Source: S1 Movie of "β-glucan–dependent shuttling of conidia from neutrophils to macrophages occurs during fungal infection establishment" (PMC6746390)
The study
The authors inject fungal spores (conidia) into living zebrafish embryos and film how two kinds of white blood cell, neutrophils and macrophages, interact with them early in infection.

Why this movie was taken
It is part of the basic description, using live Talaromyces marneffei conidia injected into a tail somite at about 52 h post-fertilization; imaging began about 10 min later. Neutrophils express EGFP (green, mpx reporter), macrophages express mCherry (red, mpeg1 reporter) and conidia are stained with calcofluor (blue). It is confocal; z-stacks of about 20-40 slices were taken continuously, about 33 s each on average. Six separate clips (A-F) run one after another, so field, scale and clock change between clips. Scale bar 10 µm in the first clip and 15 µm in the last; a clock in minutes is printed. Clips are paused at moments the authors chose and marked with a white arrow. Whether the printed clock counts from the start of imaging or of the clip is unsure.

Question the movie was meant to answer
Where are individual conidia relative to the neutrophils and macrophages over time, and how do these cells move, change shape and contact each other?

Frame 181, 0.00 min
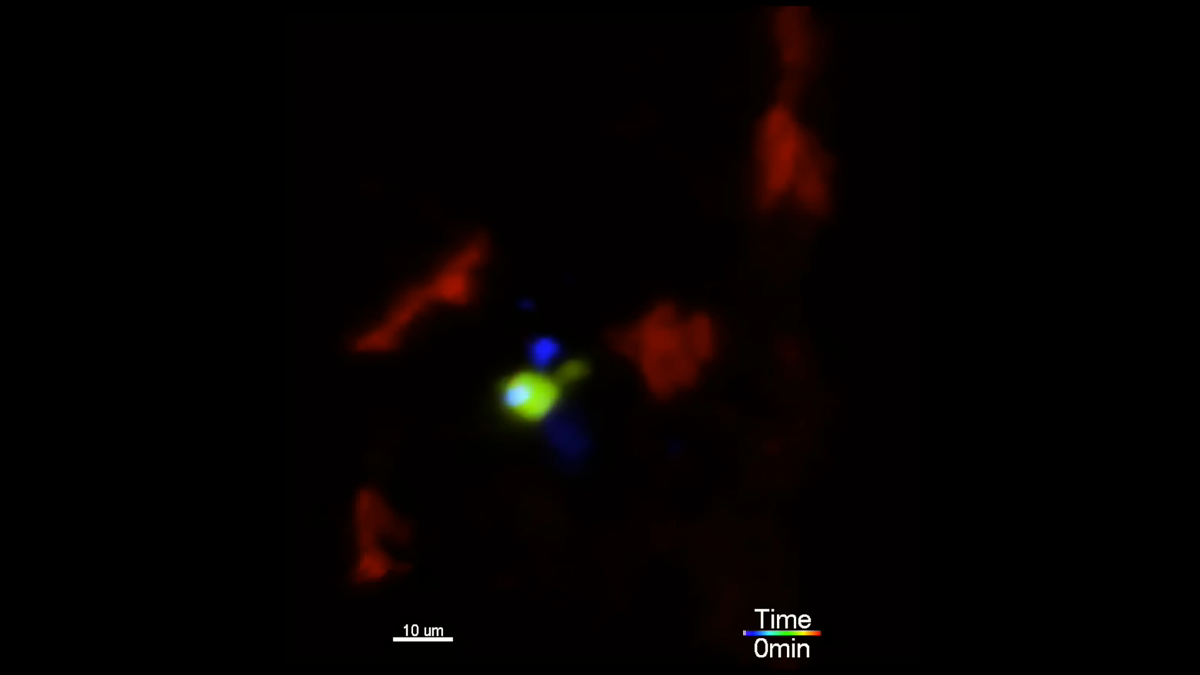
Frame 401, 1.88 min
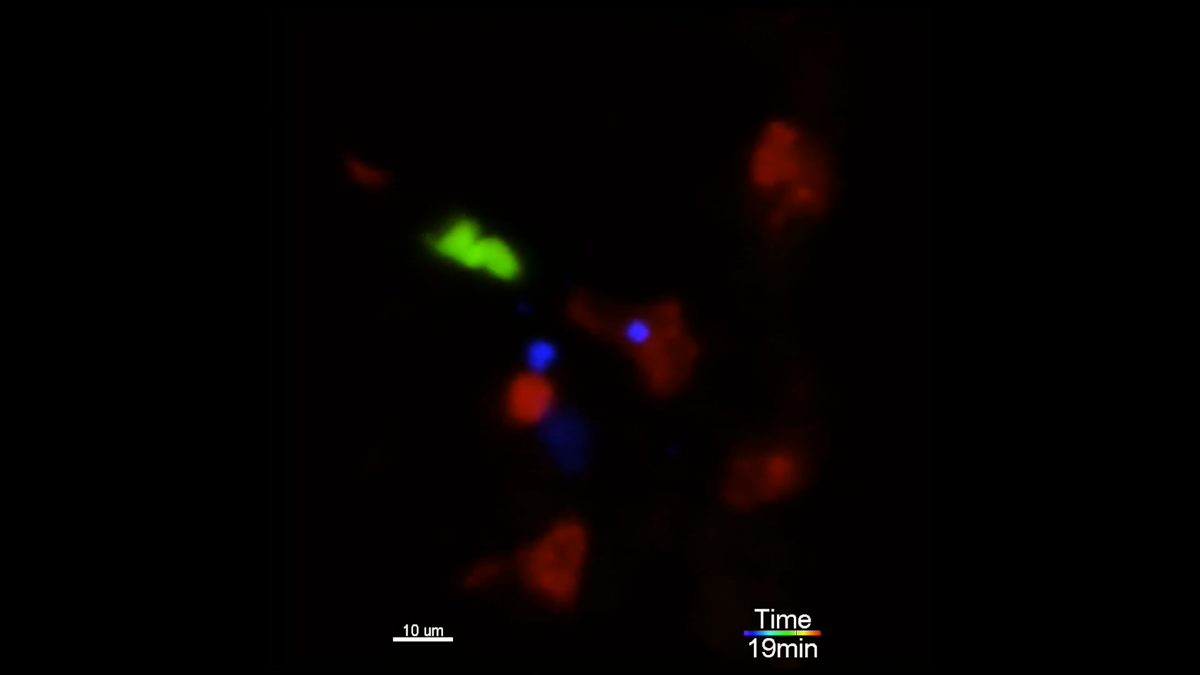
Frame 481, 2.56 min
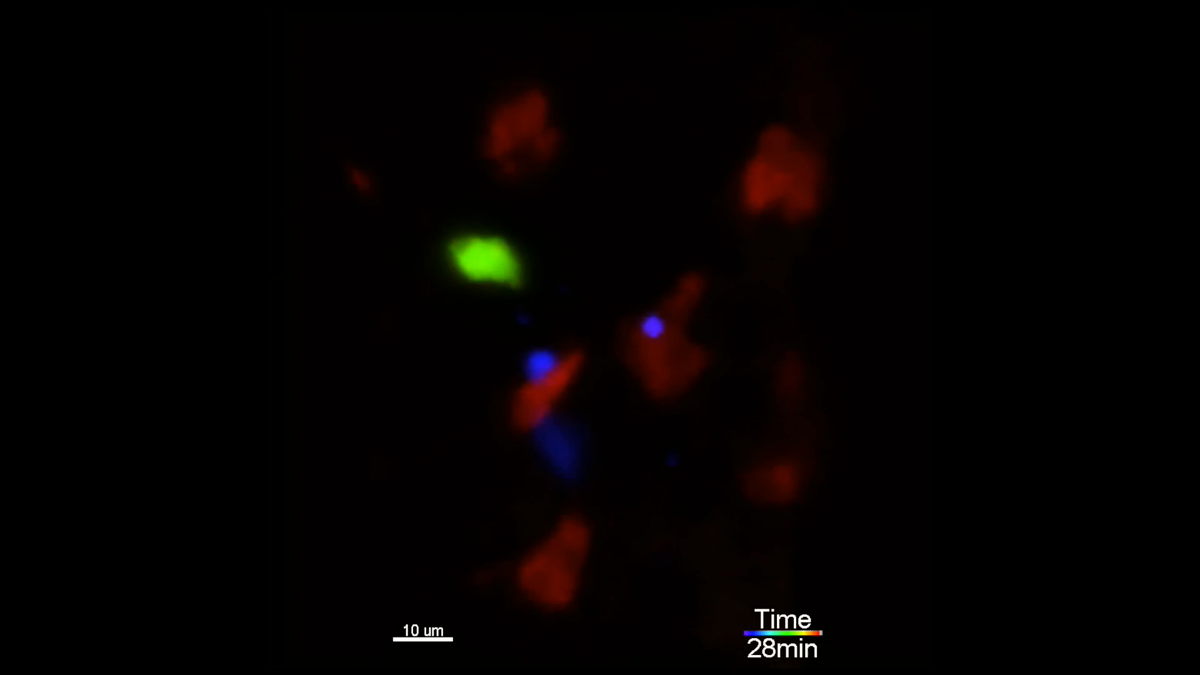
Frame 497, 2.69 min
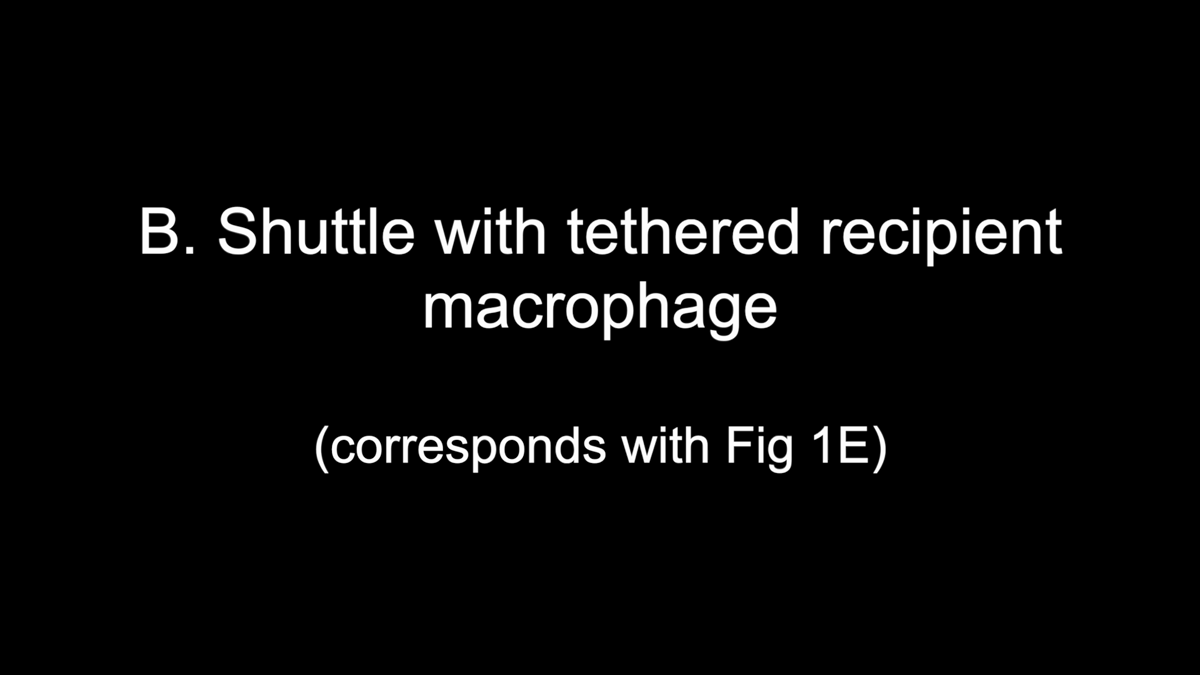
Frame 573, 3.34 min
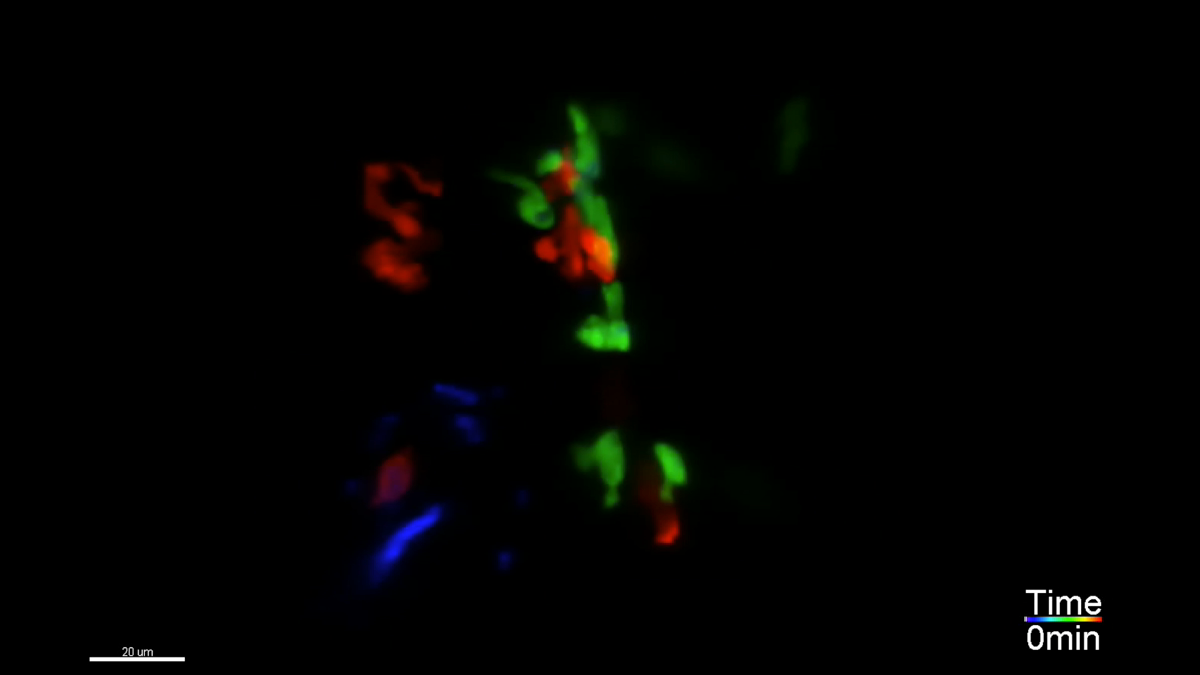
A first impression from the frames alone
The spore is largely clear of both cell labels during the crossing. Frames: at 10-11 min the conidium is an isolated calcofluor disc at the neutrophil's rim, then at the very tip of a tapered mCherry process, with little EGFP or mCherry around it. It overlaps the macrophage body only later. Inference: this favours an exposed spore passed between surfaces over macrophage engulfment of a spore-containing neutrophil pocket. Cytoplasmic reporters would miss a thin membrane cup, so a hidden envelope remains possible. A similar state appears in F, where a dim conidium projects past the EGFP at 7 min.

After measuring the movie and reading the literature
Spore leaves neutrophil's glow before macrophage's glow closes
In two of six measured spore handovers, the spore had left the neutrophil's glow but was not yet in strong macrophage glow for one or two time points; whether a thin membrane still wrapped it cannot be seen in these movies.

Is a spore passed from neutrophil to macrophage wrapped in a piece of the neutrophil, or exposed between the cells? The decisive tests, fast membrane labels or an outside-only spore stain, cannot be run here. I could only time the loss of neutrophil EGFP and gain of macrophage mCherry at the spore.

In clip A the spore is strongly green over the neutrophil (176-223), sits at its rim from about 4 min, and reads 33-34 once the donor retracts, the same as later inside the macrophage. The donor's edge is then 4-6 µm from the spore centre; even at the lowest threshold it is 2.7-4.3 µm. Strong mCherry arrives only at 11 min, when red jumps from 35-36 to 62-69 and surrounds the spore at the process tip. The low-signal stage lasts two stacks, about one minute.

Three results narrow the claim. Faint red already lies on the spore in those two stacks (corrected 8-9, against 34-41 afterwards), so the macrophage may already be touching or cupping it. A neighbouring spore also turned red briefly when a macrophage touched it, so a single red value does not prove enclosure. And the stage is not general: it appears in 2 of 6 decided handovers, clip A and the A. fumigatus clip S2D, where it lasts one stack. Clips B, C and both spores of F show mCherry at or beside the spore by the handover. Clip D is undecided.

What is seen, then, is an order of events in two handovers: neutrophil glow lost, then strong macrophage glow gained. That argues against a sizeable bite of neutrophil cytosol in these two. It says nothing direct about membrane, given cytoplasmic labels, 0.76 µm pixels and 28 s stacks. Clip C leaves a green strand in the macrophage, so cytosol may cross in other events.

The source paper already draws this spore uncovered between the cells (Fig 1D). Fig 4B tracks it with no outside stage, and S5 Fig classes longer extracellular periods as a different process. From membrane-labelled dead spores the authors infer whole phagosome transfer, untested for clip A. The nearest other opened paper is Cryptococcus release followed by uptake between macrophages.

Overall: a real, brief and occasional stage, visible in the paper's own figure. The provocative reading, very short release and recapture, remains possible in these two events at about one in five.

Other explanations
1. Membrane-lined phagosome passed with almost no cytosol (authors' model). For: EGFP-CaaX flanks spores before and just after transfer, Fig 3B-D. Against: dead spores, few events; untested in clip A. About 55%.
2. Bare spore: release at the contact, then uptake. For: donor edge 4-6 µm away before strong mCherry. Against: faint red already on the spore; Fig 3C-D. About 30%.
3. Spore merely stuck to the neutrophil surface for minutes beforehand. For: at its rim from about 3-4 min. Against: Fig 1B section puts it inside at 2 min. About 10%.
4. Bite of EGFP-filled cytosol, quenched at once. Against in A and S2D: green is at floor before strong mCherry arrives. For in other events: a green strand remains in the clip C macrophage, S1 Table 'cytoplasm transfer'. About 5% for clip A.
5. Display artefact (bright blue hiding colour). Against: red and green are both readable through the same spore inside cells.

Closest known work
PMC6746390 (source, opened): same event, same exposed-looking rendering, read as phagosome transfer. Left as new: only the stack-by-stack order of label loss and gain, measured in two events.
PMC9302974 (opened, passages): Cryptococcus Dragotcytosis, macrophage to macrophage, by non-lytic exocytosis then phagocytosis; same two-step order, different cells and fungus.
PMC4786427 (not opened, search abstract only): trogocytosis-associated bacterial transfer with donor cytosol; opposite prediction for donor label.
PMC1988836 and PMC3430864 (not opened, search abstracts only): Cryptococcus cell-to-cell spread; Candida expulsion.

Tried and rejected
Frames 281-313 as independent evidence: rejected, frozen pause. Fully clear of both labels: narrowed, faint corrected red of 8-9 lies on the spore at 317-325. Neighbouring spore as a clean control for red: weakened, it rose to R58 at frame 325 when a macrophage touched it, then fell back to 24-25; so proximity or overlap in projection can raise red, and only persistence separates the two. Clip F and clip B as repeats: rejected. Clip D: first threshold failed; re-measured, green falls to floor but red shows no step, undecided. In clip B the tracker lost the spore at frame 713 (core 0/0/0), so only the pause was used. S3 untestable at 3-min stacks.

